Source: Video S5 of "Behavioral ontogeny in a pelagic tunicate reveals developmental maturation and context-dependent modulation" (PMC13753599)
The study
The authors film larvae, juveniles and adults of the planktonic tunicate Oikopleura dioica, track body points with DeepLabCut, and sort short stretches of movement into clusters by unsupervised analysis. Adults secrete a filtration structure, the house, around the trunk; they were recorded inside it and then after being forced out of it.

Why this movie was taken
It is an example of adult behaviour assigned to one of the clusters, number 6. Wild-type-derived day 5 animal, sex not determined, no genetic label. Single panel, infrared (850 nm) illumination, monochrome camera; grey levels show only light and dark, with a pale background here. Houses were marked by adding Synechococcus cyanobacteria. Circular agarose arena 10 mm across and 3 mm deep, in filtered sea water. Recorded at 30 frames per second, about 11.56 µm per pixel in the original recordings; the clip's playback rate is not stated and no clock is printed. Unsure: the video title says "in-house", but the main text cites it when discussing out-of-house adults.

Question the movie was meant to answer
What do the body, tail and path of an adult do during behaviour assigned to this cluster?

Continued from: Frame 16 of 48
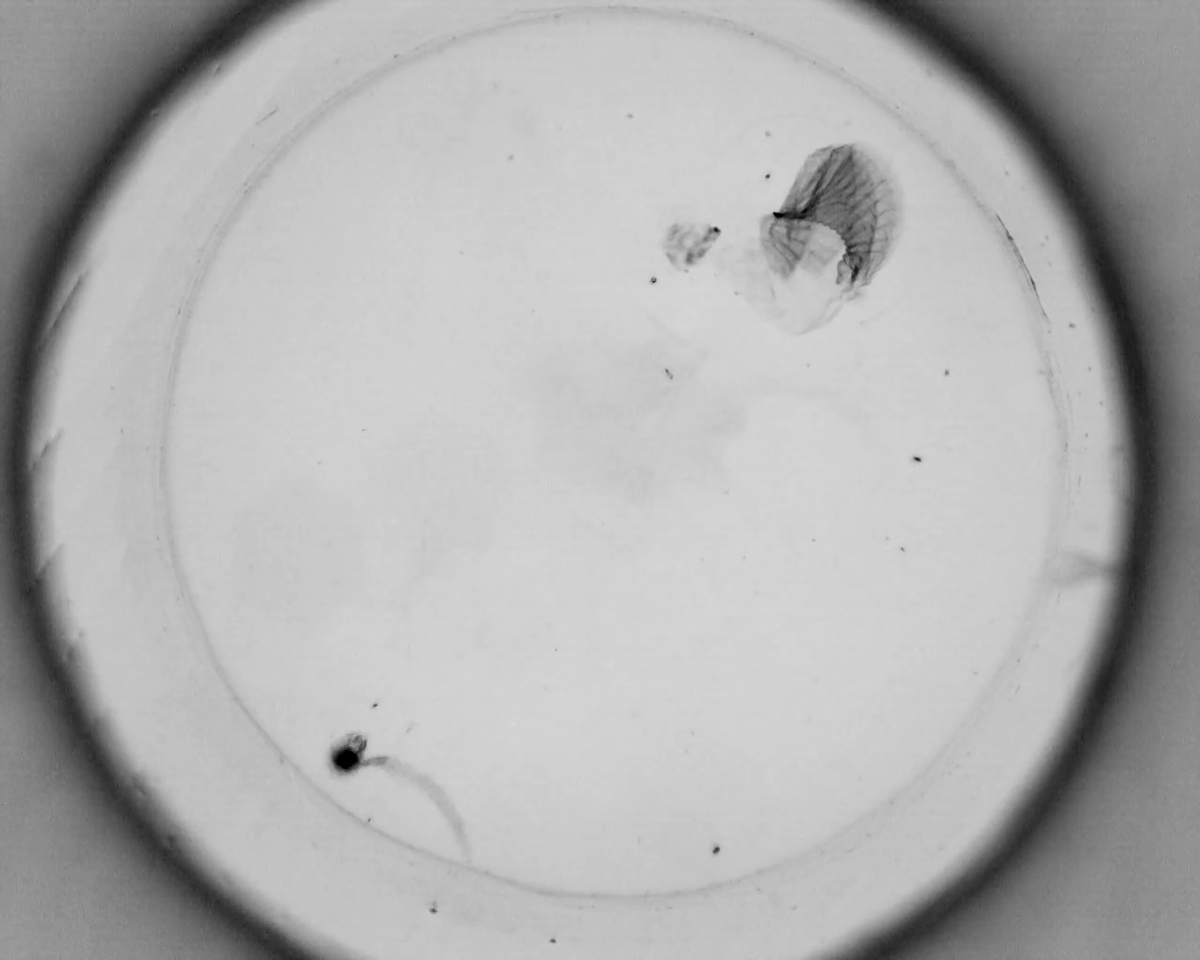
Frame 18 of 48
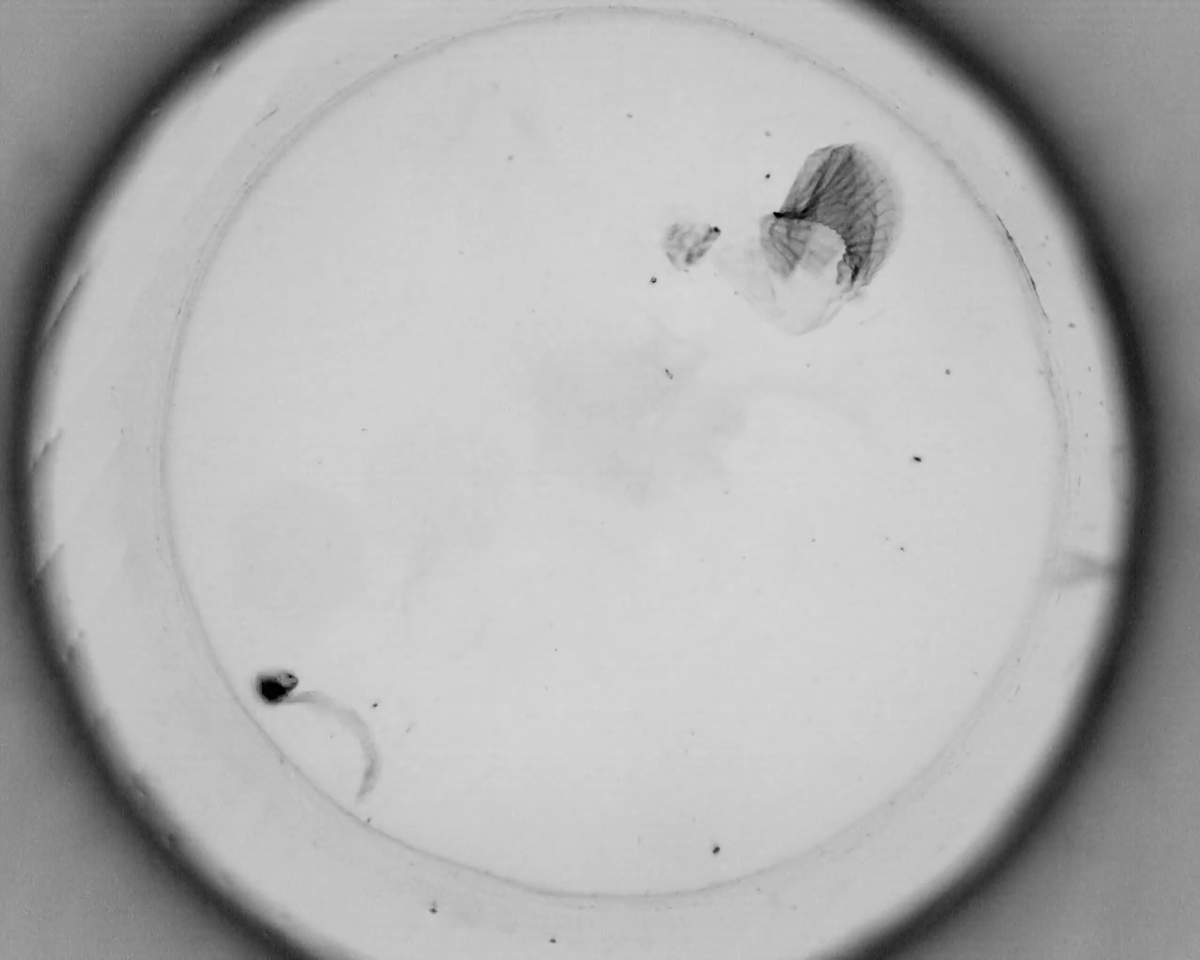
The adult now swims steadily along the wall instead of rocking beside it. The trunk advances in two same-direction steps of roughly 0.5 and 0.65 mm, nearly two trunk lengths in all, with the gut on the leading, wall-facing side.

The tail stays arched toward the interior throughout, and its strongest curvature shifts tailward until the distal third points back toward the wall. This fits a bend travelling down the notochord as muscle activity passes along the tail. The dark stretch also moves from the base to near the tip before fading, so the ribbon's twist probably shifts too.

A fixed one-sided arch should steer the animal round, yet its path is nearly straight. The opposite half-strokes are therefore probably being missed between frames, with sampling catching similar beat phases, although a brief glide remains possible. The paler lobe swings from beside the gut to partly behind it, so the trunk is still yawing or rolling, but this no longer prevents net travel.

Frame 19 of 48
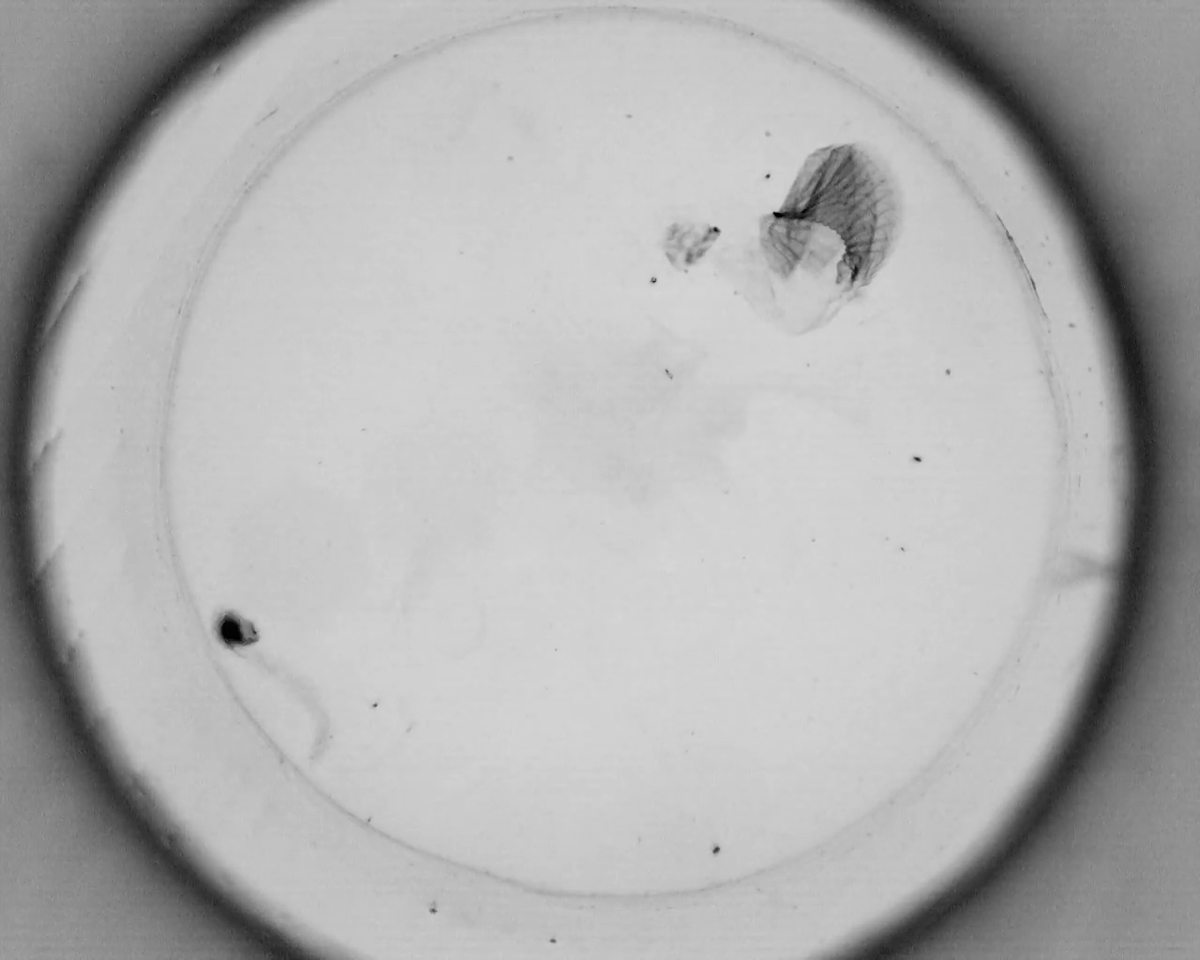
The adult keeps swimming along the wall and takes its longest step of this run: about 0.8 mm, roughly one and a third trunk lengths, after steps of about 0.5 and 0.65 mm. A particle drifting across the arena moves evenly from frame to frame, so the frames are evenly spaced and the animal is covering more ground per interval. Sampling different phases of the beat could still make the steps unequal.

The proximal half of the tail has straightened, leaving the strongest bend in the distal third, with the tip still pointing wallward. This strengthens the case for a tailward-travelling bend: the muscle near the base has probably relaxed, or its opposite band has engaged, while bending persists distally. A separate beat caught at this phase remains possible.

The paler lobe keeps its place beside and slightly behind the gut, so the trunk turns with its curving path but is still not aligned with it. The path runs nearly parallel to the wall, with the trunk almost touching it. The wall may be guiding the animal passively; no distinct touch response is visible.

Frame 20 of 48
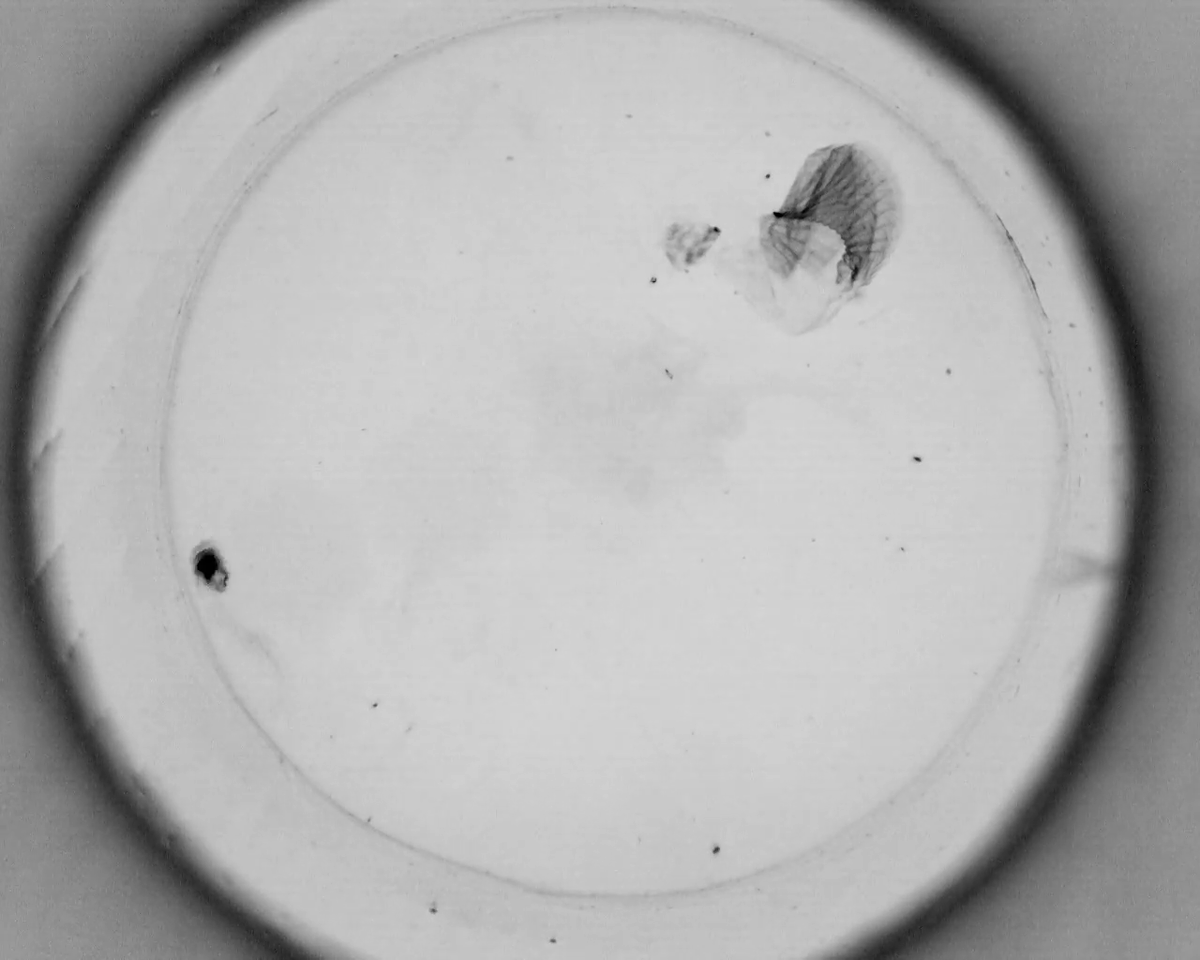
The adult keeps up its fast run along the wall. The trunk advances about 0.8 mm, matching the previous step, so swimming has held its pace rather than sped up further.

The wallward hook at the tail tip has opened. The faint tail now looks like a shallow S, with its base bulging slightly toward the wall and its distal part still bulging inward. A new opposite bend near the base, following the older one tailward, fits alternating contraction of the two muscle bands against the notochord. This supports the earlier idea that opposite half-strokes were being missed, though twisting could alter the apparent curves. The tail also looks shorter, probably because it is foreshortened or blurred by fast beating.

The trunk has turned so that its gut-to-pale-lobe axis lies closer to the path, with the gut leading. The path curves with the wall at nearly constant clearance; passive guidance and active steering both remain possible.

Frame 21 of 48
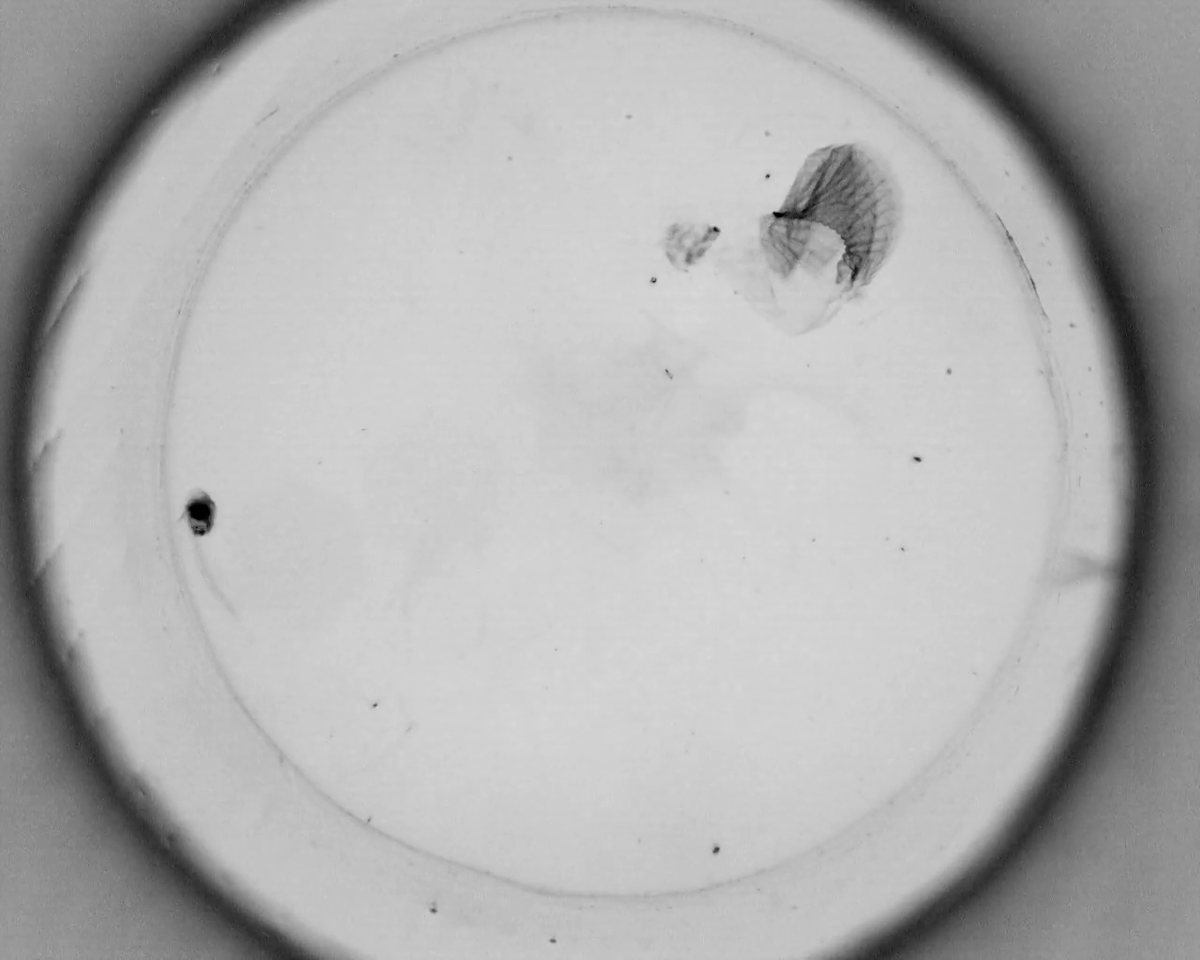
The adult keeps swimming along the wall but covers less ground: the trunk advances about 0.6 mm after two steps of roughly 0.8 mm. The run has therefore slowed by about a quarter over this interval, though a different beat phase could explain a single shorter step.

The tail's shallow S has become one gentle arc bulging toward the wall. The bend that had just appeared at the base now occupies most of the visible tail, while the older inward bulge has gone. This is expected if one muscle band's contraction spreads tailward along the notochord, and it strengthens the case for alternating half-strokes during the straight run. The tail still looks short and faint, so its tip may be hidden by blur or foreshortening.

The paler lobe now sits almost directly behind the gut, so the trunk has yawed or rolled into line with its path. A thin spur projects wallward beside the gut, possibly trunk tissue or house rudiment seen in profile; wall contact is not resolved.

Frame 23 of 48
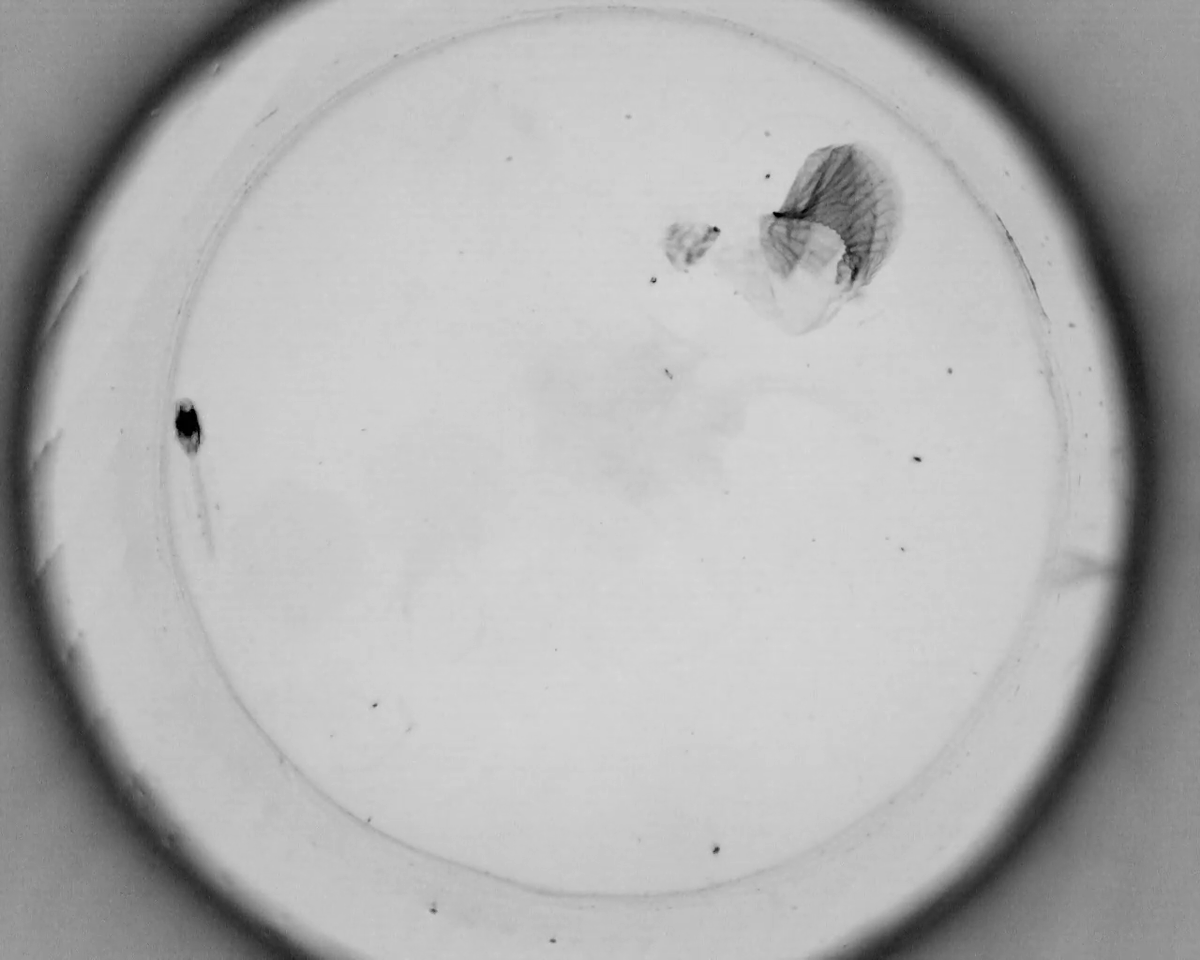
The adult is still swimming along the wall, now more slowly and with its body streamlined. The trunk advances about 0.55 and then 0.45 mm, continuing the decline from 0.8 mm. The wallward bulge in the tail flattens until the tail trails nearly straight, so the visible side-to-side bending has subsided.

A glide is tempting, but probably not the whole explanation. At this size, viscous drag should stop an unpowered animal within a small fraction of a second, and the decline is gradual. Faint streaks now flank the tail's thin core, as expected if the ribbon has rolled face-on. A flat tail bends across its broad face, so the muscles may now be beating it toward and away from the camera; smaller strokes or missed phases are alternatives.

The trunk now looks longer, probably because it has pitched level. A short rounded pale cap leads the gut and a tapered pale lobe trails over the tail base. In *O. dioica* the gonad lies at the rear of the trunk (PMC7921577), and housed adults in this study point the tapered pale end at their filters. The leading cap is therefore probably gonad and the trailing lobe the pharynx and mouth: the animal swims rear end first, with its ventrally inserted tail running past the mouth. The wallward spur is no longer visible, so it was probably seen only in that orientation.

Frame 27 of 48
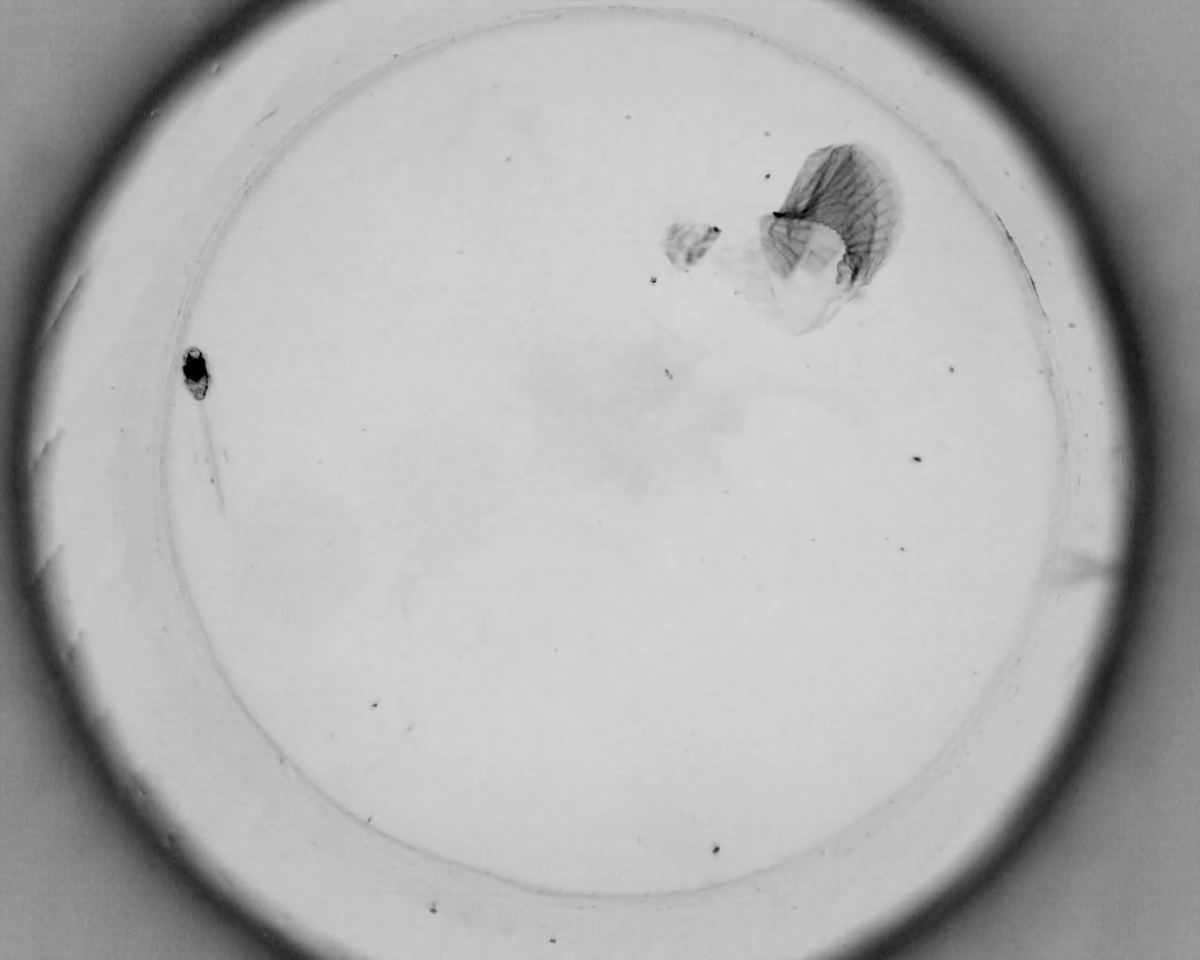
The adult stops making steady headway and rocks back and forth along its path, with the tail probably now beating toward and away from the camera. The trunk nearly stalls, advances about 0.5 mm, falls back about 0.7 mm, then moves forward about 0.85 mm, a net gain of roughly one trunk length. The stall comes with a compact, round trunk, so the animal has probably pitched toward end-on.

At the backward excursion the trailing tail disappears and thin dark bars cross the path ahead of and behind the trunk. These are probably edge-on folds of the tail ribbon, bent sharply above or below the body. The bars roughly match the spacing of faint streaks flanking the tail in other views, probably the fin margins of a face-on ribbon. Recoil from such strokes could drive the rocking.

This strengthens the idea that the straight-looking tail hides vertical bending seen face-on. Alternating muscle bands probably still drive it, after the body rolled.

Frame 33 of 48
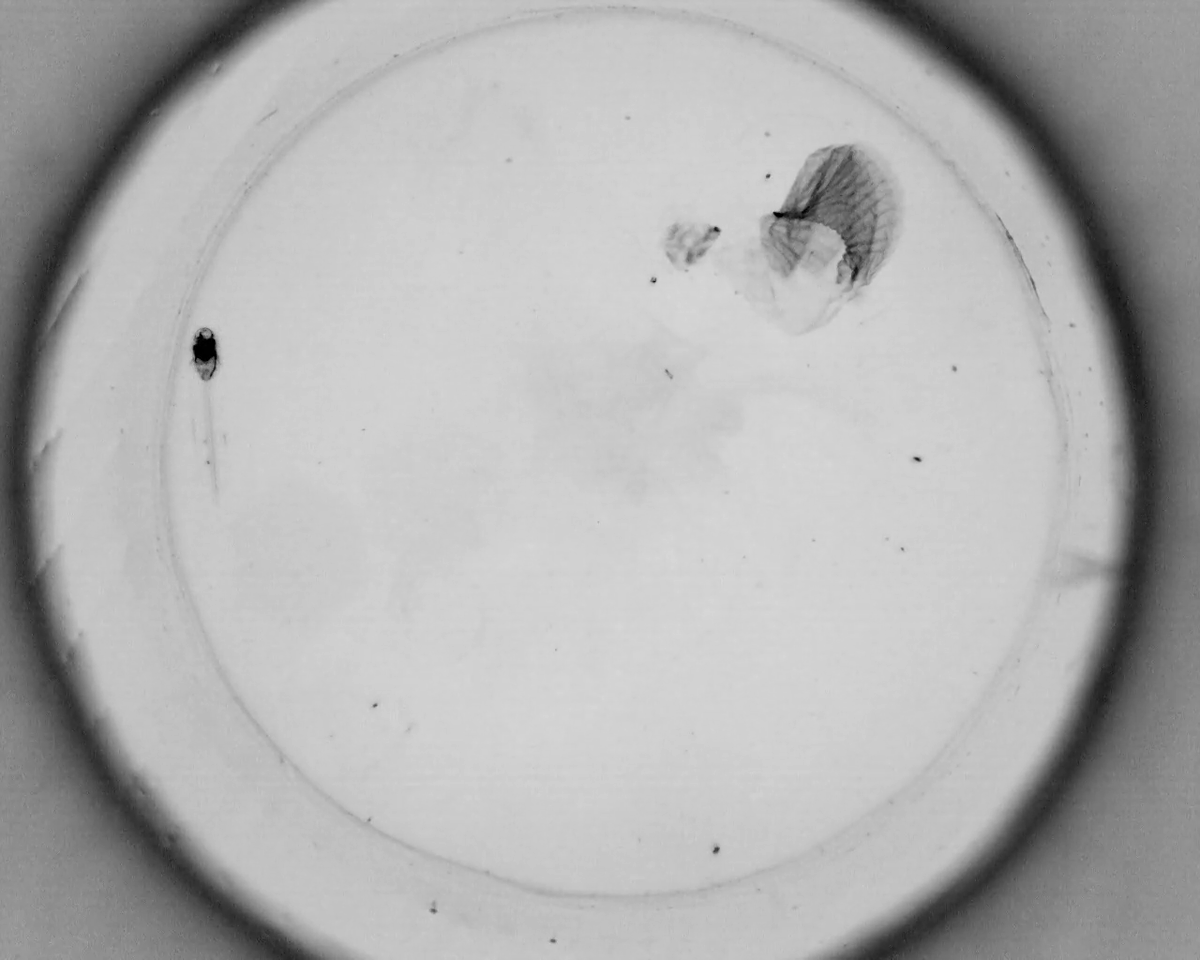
The adult has now paused. After one last pitch it holds almost the same place and pose, so the tail muscles have probably stopped driving it. The trunk first slips back about 0.3 mm and rounds up, as if tipped end-on, then levels and moves forward about 0.4 mm. From there it shifts by 0.05 mm or less per step, with the tail straight behind it.

The abrupt stop fits viscous drag halting a small, unpowered swimmer, while the notochord probably holds the resting tail straight. Strokes toward the camera should still rock the trunk, and their repeated sampling at one phase is unlikely, so the vertical beating inferred during the rocking has probably ceased. The faint streaks keep station beside the tail, supporting fin margins of a face-on ribbon.

Another adult filmed outside its house in this study also alternates travel with stops, so swimming in bouts is not peculiar to this animal; what ended this one is not visible.

